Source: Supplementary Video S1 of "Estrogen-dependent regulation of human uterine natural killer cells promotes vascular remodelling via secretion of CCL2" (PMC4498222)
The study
The authors isolate uterine natural killer (uNK) cells from human first trimester decidua (8–12 weeks of gestation) by magnetic sorting (CD3 depletion, then CD56 selection), and test whether estrogens act directly on these cells, including on their movement and on the factors they secrete.

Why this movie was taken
It is the vehicle control (dimethyl sulfoxide, DMSO) of a chemokinesis (non-directed movement) assay; a companion movie shows cells given estradiol (E2, 10⁻⁸ M). Primary uNK cells are suspended in a collagen matrix in an Ibidi µ-Slide Chemotaxis 3D chamber, with serum-free, phenol red-free RPMI 1640 medium in both reservoirs. Single greyscale transmitted-light-type view on an inverted Zeiss Axiovert 200, 37 °C, 5% CO2; no fluorescent marker is described. One frame every 5 min for 4 h, played at 5 frames per second. No clock or scale bar is printed in the frames shown, and the magnification is not stated. The paper does not identify the long line or the large round objects in the field. Individual cells were tracked manually in ImageJ.

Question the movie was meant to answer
How much, how fast and in what manner do uNK cells move in collagen under vehicle control conditions?

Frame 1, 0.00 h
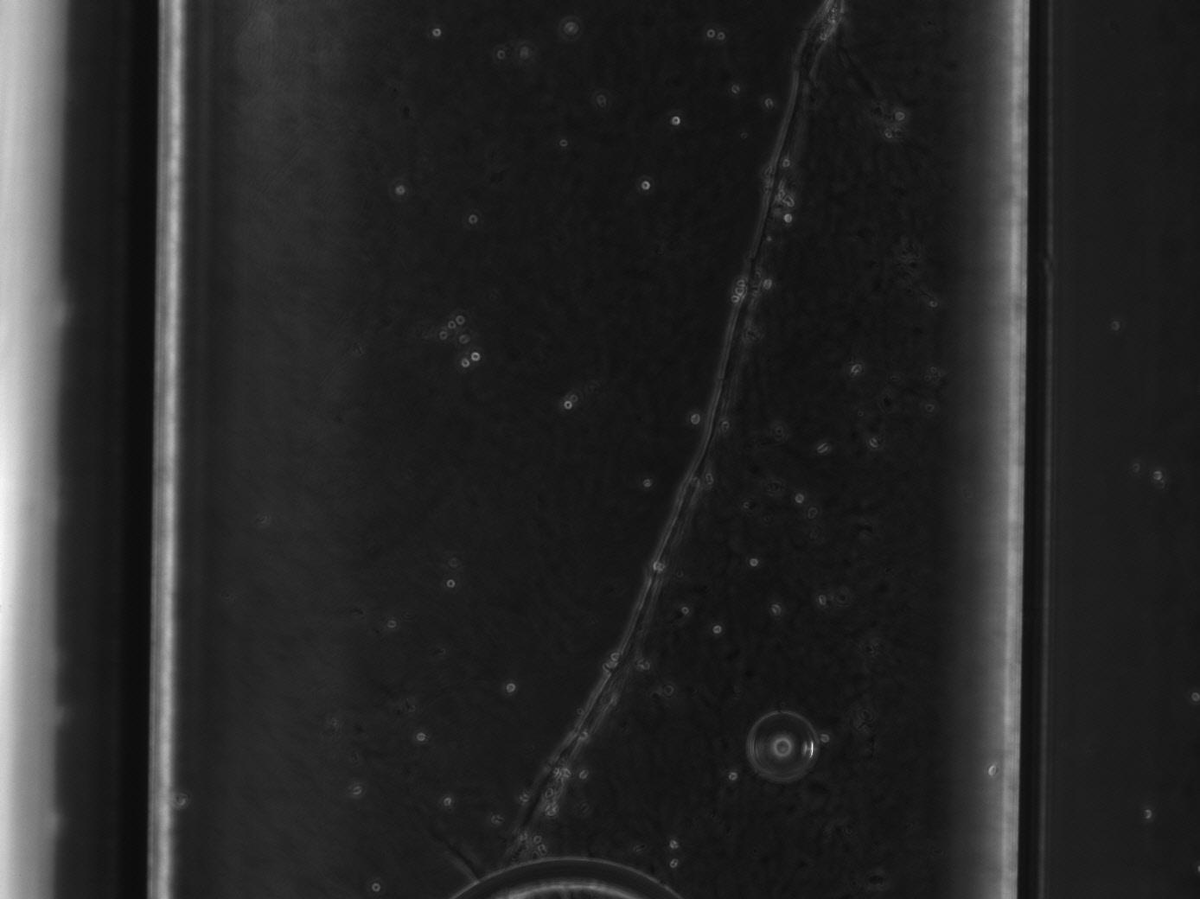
Uterine NK cells, the main lymphocytes of first-trimester decidua, sit here alone in a collagen gel, without the stroma, trophoblast and spiral arteries they normally move among. In other 3D collagen work, lymphocytes crawl in an amoeboid way: actin pushes out a leading edge, myosin II squeezes the rear, and the cell slips between fibres with little adhesion or matrix digestion. Because both reservoirs hold the same serum-free medium, no imposed gradient should give the cells a direction. The assay therefore probes basal motility, driven by the cells' own machinery and perhaps by factors they secrete, as the DMSO baseline for estradiol.

At the start, most of the cells that can be resolved are small, rounded and refractile, without a clear front or rear, as expected of lymphocytes recently suspended in gel. They lie sparsely between the chamber walls, some sharp and some blurred because they occupy different depths. A few form a loose group, and many line the long track crossing the gel, which may be a fibre or a fold or crack in the collagen; whether cells gathered there actively or were trapped during casting is unknown. The large round objects are probably air bubbles, far too big to be lymphocytes. One frame cannot tell which cells are motile or even alive.

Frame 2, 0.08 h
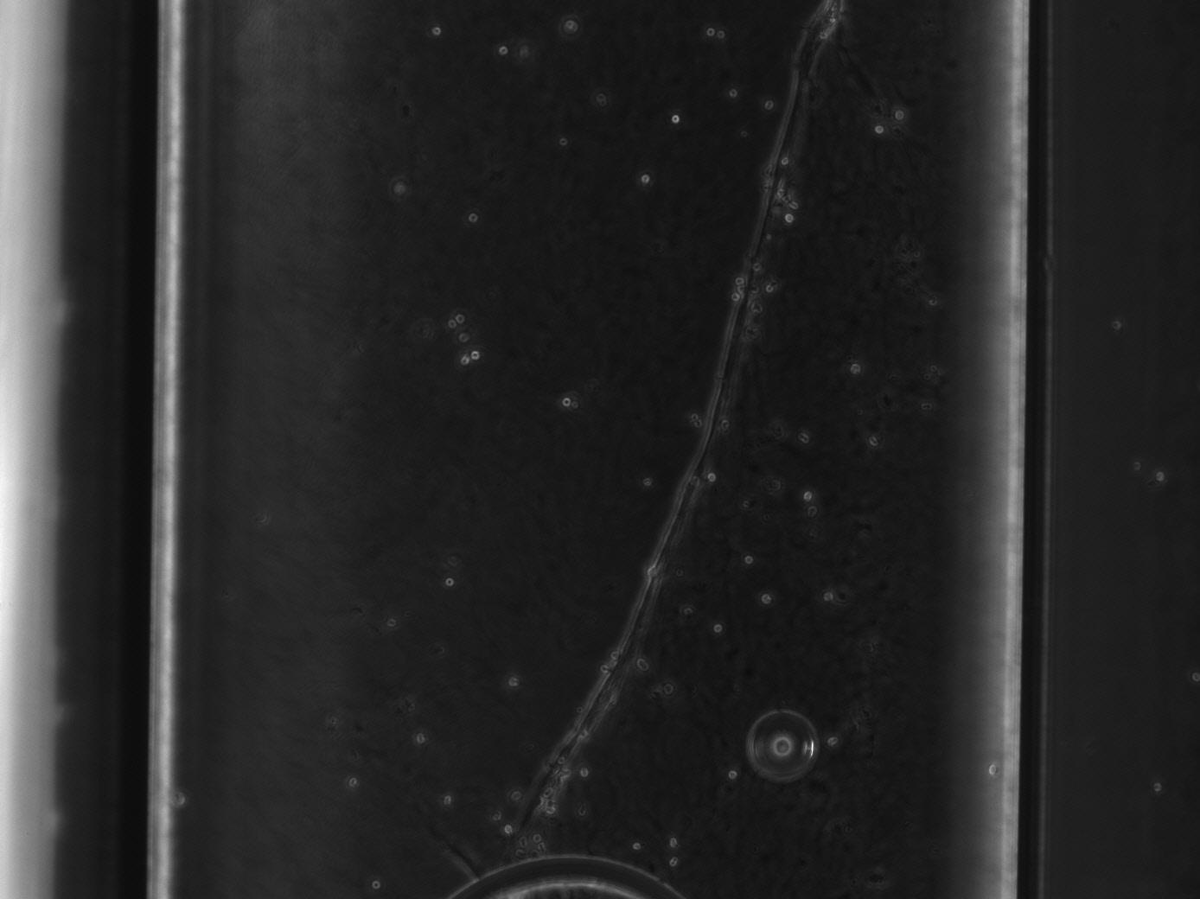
Some uNK cells are already crawling: over five minutes, several between the long track and the nearer chamber wall shift by about one to two cell diameters, in different directions. One elongated cell moves away from the wall and another moves diagonally, while the cell beside the smaller bubble edges away from it. Close neighbours, the bubble and a cell against the wall stay almost still, so stage drift or gel flow cannot explain these steps. This chamber type has a 1 mm wide observation area (PMC6136702), which makes a rounded cell here about 10–11 µm across, so the faster steps are roughly 3–5 µm/min, plausible for actomyosin-driven amoeboid crawling. The differing directions fit unguided movement, though one interval cannot establish randomness.

Motility is uneven: the loose group largely holds its arrangement, although one outer member blurs as if changing depth. The largest step is taken by a cell beyond the nearer wall. A second cell out there shifts the same way while others hardly move, so local drift in medium is possible. Stationary cells may be pausing, trapped or dead.

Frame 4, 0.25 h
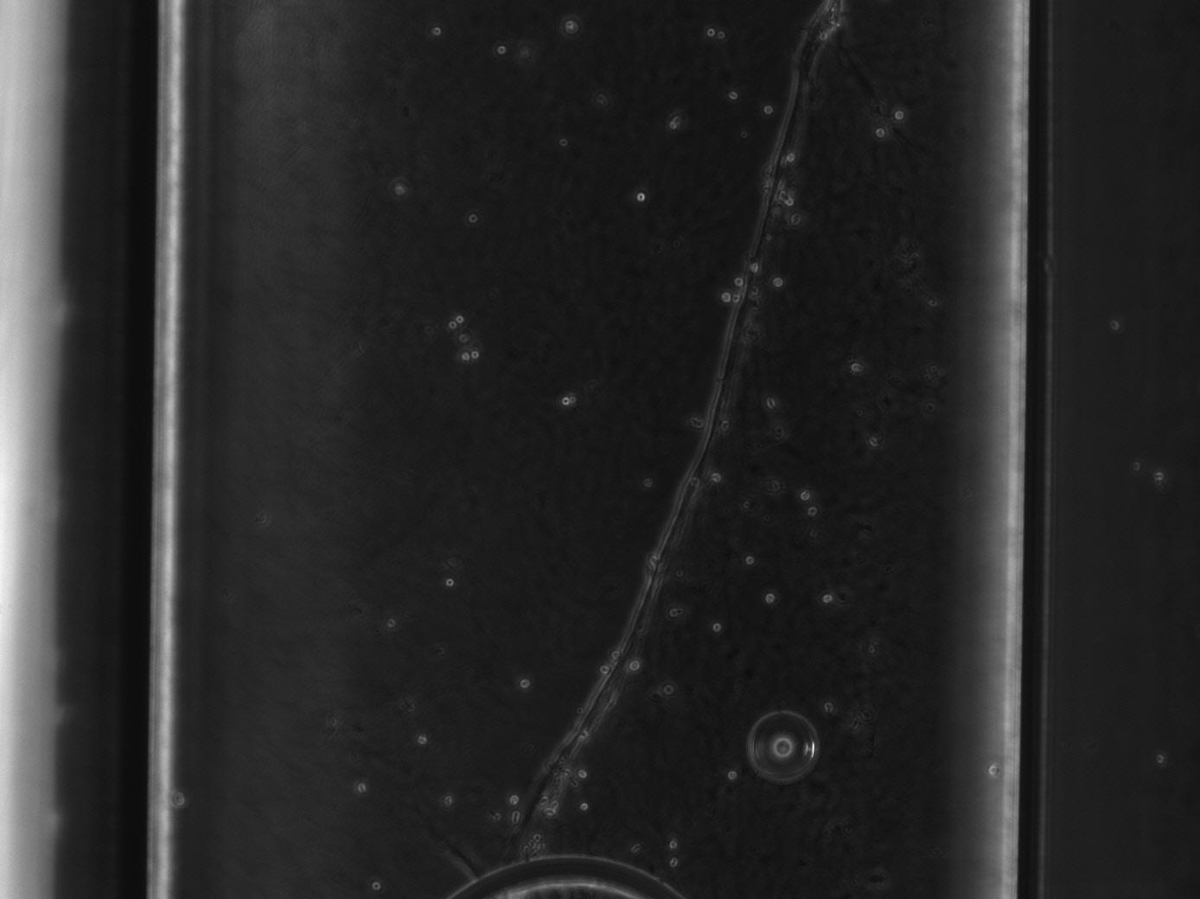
A subset of uNK cells now shows directional persistence. On the nearer-wall side of the long track, the elongated cell that was already moving away from the wall crawls diagonally toward the track in two further steps of two to three cell diameters each, about 5–6.5 µm/min. Such persistence probably reflects a stable front–rear polarity, with actin protrusion kept at one end and myosin II contraction at the other.

The track is not a permanent trap: one cell moves off its side toward the open gel, while another on the nearer-wall side heads toward it. These mixed directions again argue against a common gradient. Cells also appear to move in depth; one sharp cell high in the gel becomes blurred with little sideways shift, so flat tracking would underestimate its speed.

The loose group and several isolated cells barely shift, so motility remains uneven. Beyond the nearer wall, one cell keeps advancing beside three stationary neighbours, which makes bulk drift less likely, although a second cell farther out moves the same way and a local current is not excluded.

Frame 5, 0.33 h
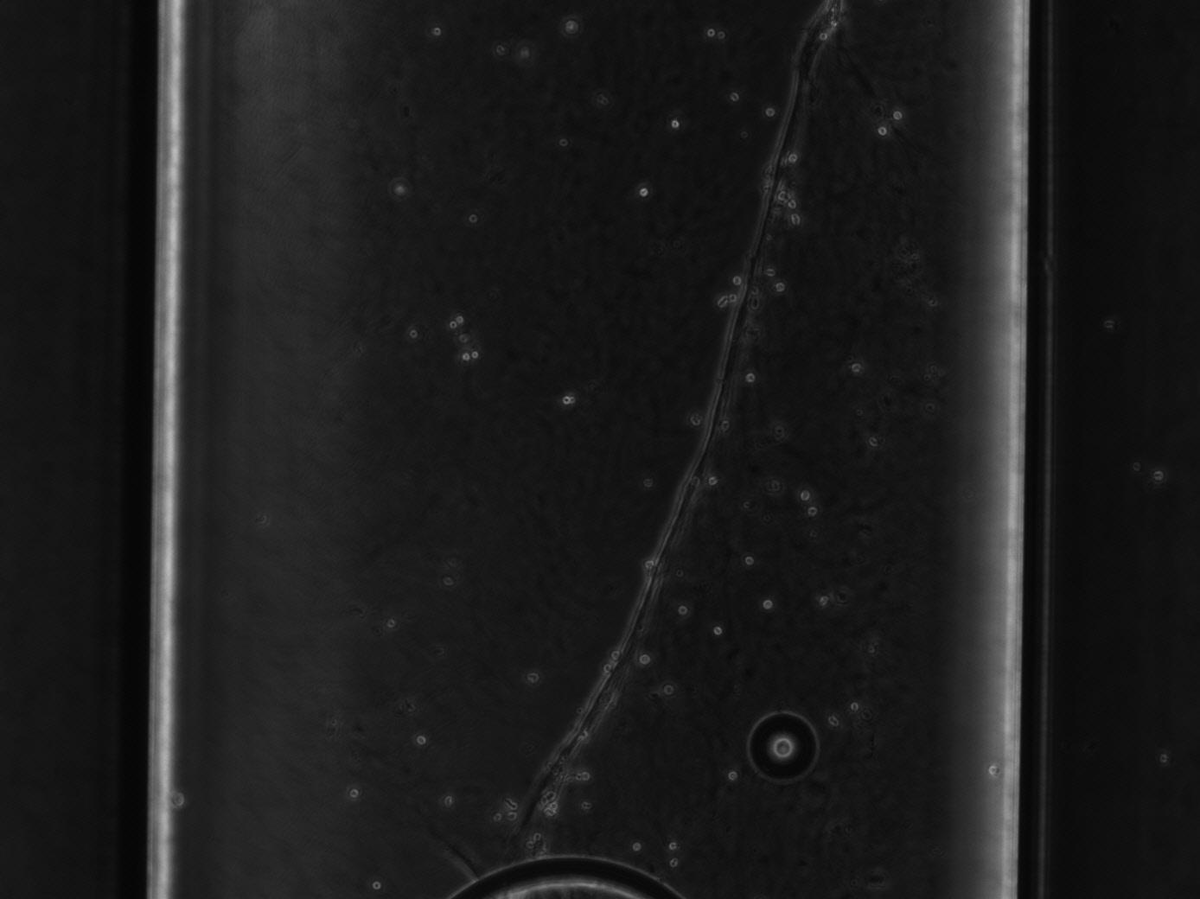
Several uNK cells now travel through the depth of the gel as well as across it, as expected of lymphocytes threading a 3D collagen mesh. A sharp cell midway along the nearer-wall side dims almost in place, while a blurred cell just beside the lower track sharpens and shifts slightly. These opposite focus changes, with most of the loose group unchanged, argue against a general focus drift. A cell also comes into focus about three diameters from that group. It is probably the group's outer member, which has slipped in and out of focus since the start, so this looks like departure rather than recruitment.

Sideways crawling continues in mixed directions, typically about a cell diameter: one cell steps off the lower track, and another moves toward the nearer wall. The persistent crawler on the nearer-wall side has probably advanced another three diameters toward the mid-track.

The bright band outside the far wall vanishes and the bubble's surround darkens, but nearby cells hold position, so this is a lighting change, not flow through the gel.

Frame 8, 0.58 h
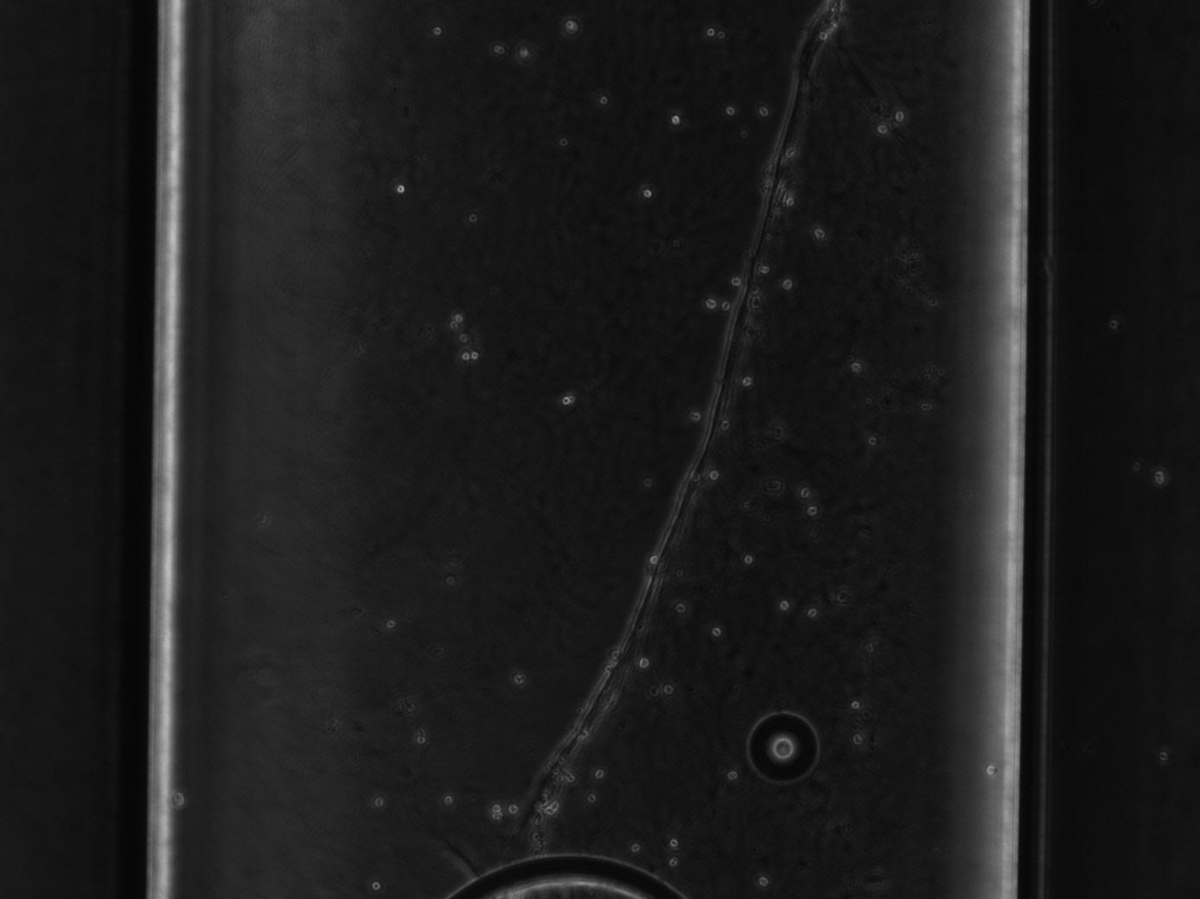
The uNK cells now show intermittent movement: pauses, runs and reversals, as in amoeboid migration, where polarity is lost and rebuilt. One cell beside the upper track stays nearly still, then crawls about two to three diameters into the gel. Another, in the open gel between the far wall and the large bubble, creeps aside, then turns back about two diameters toward the track. On the nearer-wall side of the lower track, a cell moves off and then doubles back, roughly halving its distance to a neighbour. With no imposed gradient, such turns fit spontaneous switching of the actin-rich front, though a signal between cells cannot be excluded.

Past the small bubble, one cell closes on another and then separates within about 15 minutes, so this apparent contact does not hold it; the two could also lie at different depths.

The cell that left the loose group fades again, supporting vertical movement. A lone stationary cell in the upper open gel, blurred until 0.42 h, becomes a compact bright point by 0.58 h; this could be a change of depth or rounding and shrinkage. Many other cells barely travel, so the population remains mixed.

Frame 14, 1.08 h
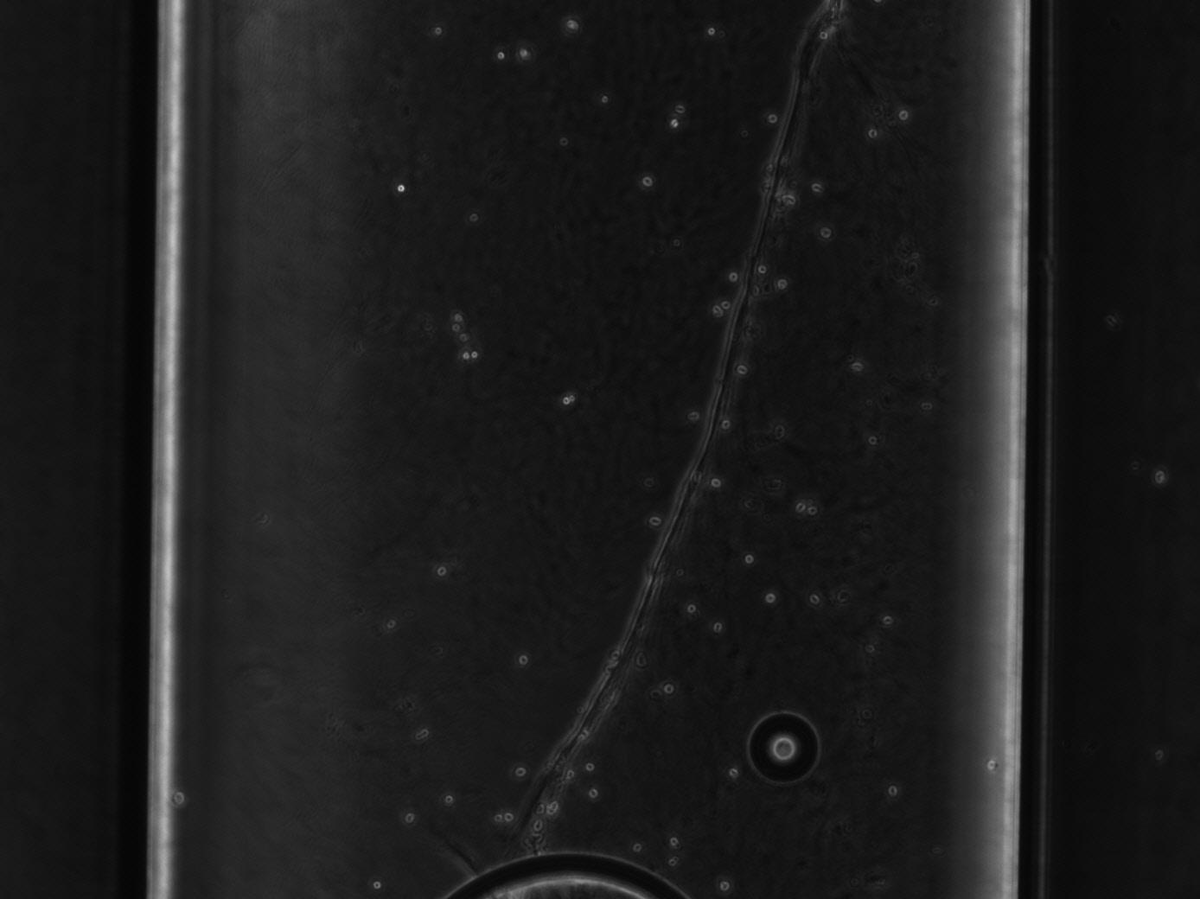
Persistent runs are now dispersing some uNK cells. Between the small bubble and the adjacent wall, two neighbours part: one travels about 110 µm up the chamber, passing over a nearly fixed cell without stopping, while the other covers about 75 µm in the opposite direction and slows after the first 15 minutes. Net speeds are about 2.5–4 µm/min. Near the upper track, another pair separates: one cell reaches the track, while the other crosses the gel and ends beside a near-stationary cell. Opposed paths from one place fit self-generated polarity better than a shared cue.

Encounters differ in duration. In one pair above the small bubble, a restless cell swings around an almost immobile partner for the whole half hour, perhaps held by adhesion or confinement; a pair below it approaches, then separates within about 20 minutes.

One cell beside the lower track defocuses, then sharpens near its starting place, probably a vertical excursion. The loose group remains fixed, but two of its cells have lost their clear centres and become smaller and more solid, as compacting cells would.

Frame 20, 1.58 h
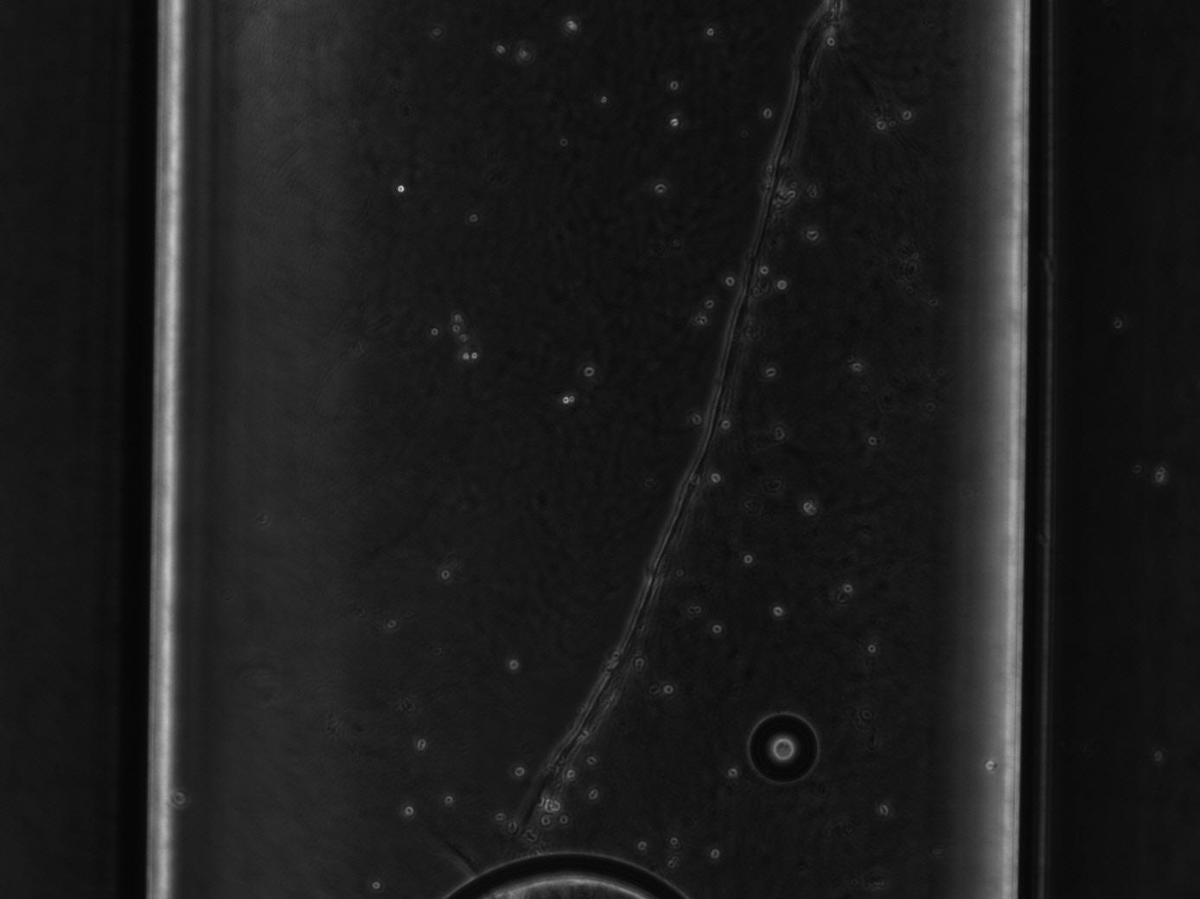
Some uNK cells now make their longest runs so far. One approaches the mid-track from the open gel and creeps along it for about five minutes. It then turns back and crawls nearly 50 µm in each of four successive frames, almost 10 µm/min, ending near the stationary pair in the open gel. The stall and turn suggest the track can act as an obstacle where the actin-rich front re-forms.

The cell that earlier ran up the chamber from beside the small bubble now turns to the nearer wall. It covers about 200 µm in half an hour, about 7 µm/min. It shows faintly through the wall's bright edge, and at 1.58 h lies on the outer boundary line, so the wall does not stop it. These opposed courses still fit unguided motility.

The restless cell above the small bubble keeps circling its fixed partner until their outlines nearly overlap, which favours adhesion or shared confinement. Beside the loose group, the outlying cell resolves and crawls about two diameters toward it. Beside the upper track, one cell of a close pair turns irregular and granular while its neighbour stays round, possibly a cell dying. Many cells remain nearly still.

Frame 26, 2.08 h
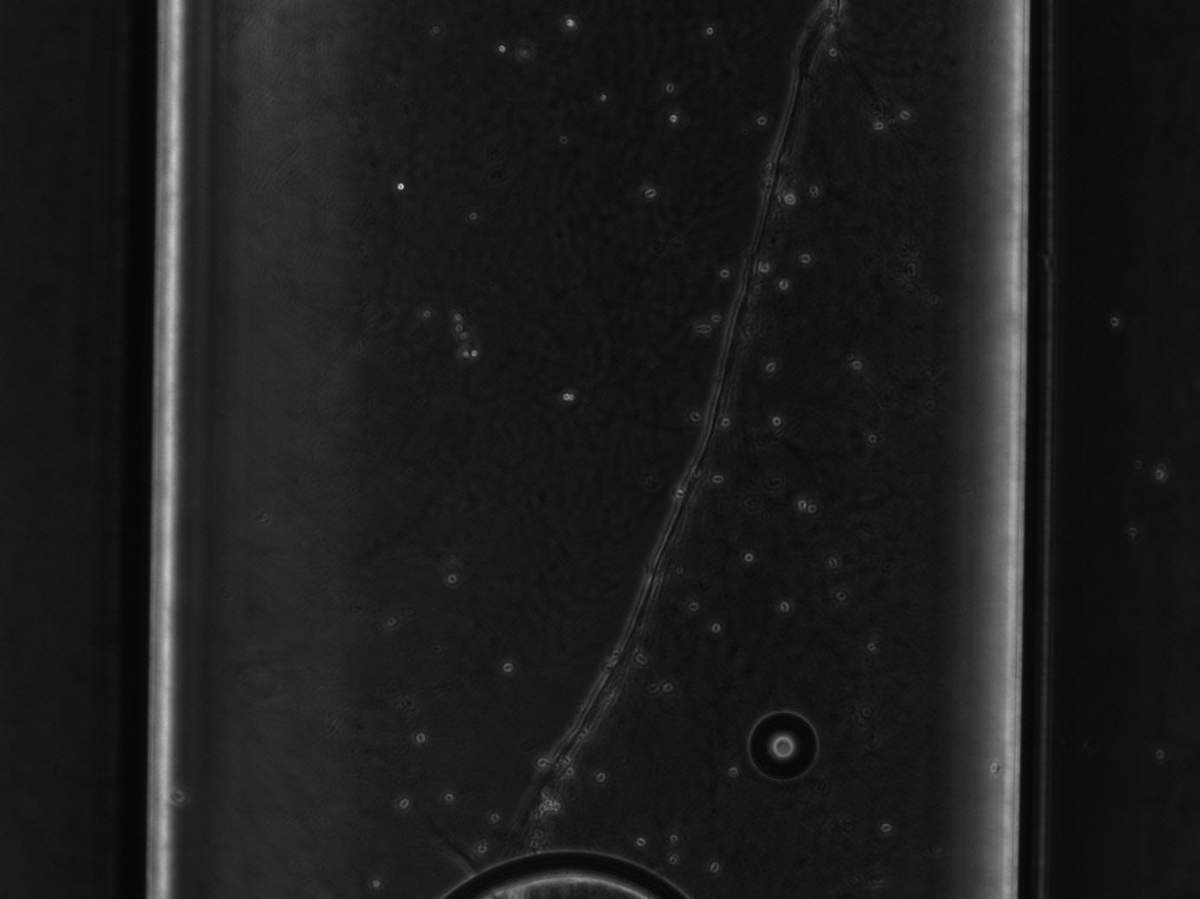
Several uNK cells now spend their motility on loops and reversals, so they crawl far but end near where they began. Above the small bubble, one cell heads toward the adjacent wall, swings up the chamber and returns. Its path is about 185 µm in half an hour (6 µm/min), but its net displacement only about three cell diameters. Beside the lower track, another goes out about four diameters, then comes back. Without a gradient, the actin-rich front probably re-forms on new sides, giving speed with little directionality.

The cell that crossed the nearer wall emerges beyond it and crawls on for about 100 µm, nearing a stationary pair there. The fast runner in the open gel reaches another stationary pair, passes it within about ten minutes and then cannot be followed, so proximity did not hold it. In contrast, the restless cell above the small bubble has stayed with its fixed partner since the start.

A cell near the lower track crawls onto it and stays; another appears at mid-track by 1.83 h and lingers, from an unclear origin. The loose group remains fixed.

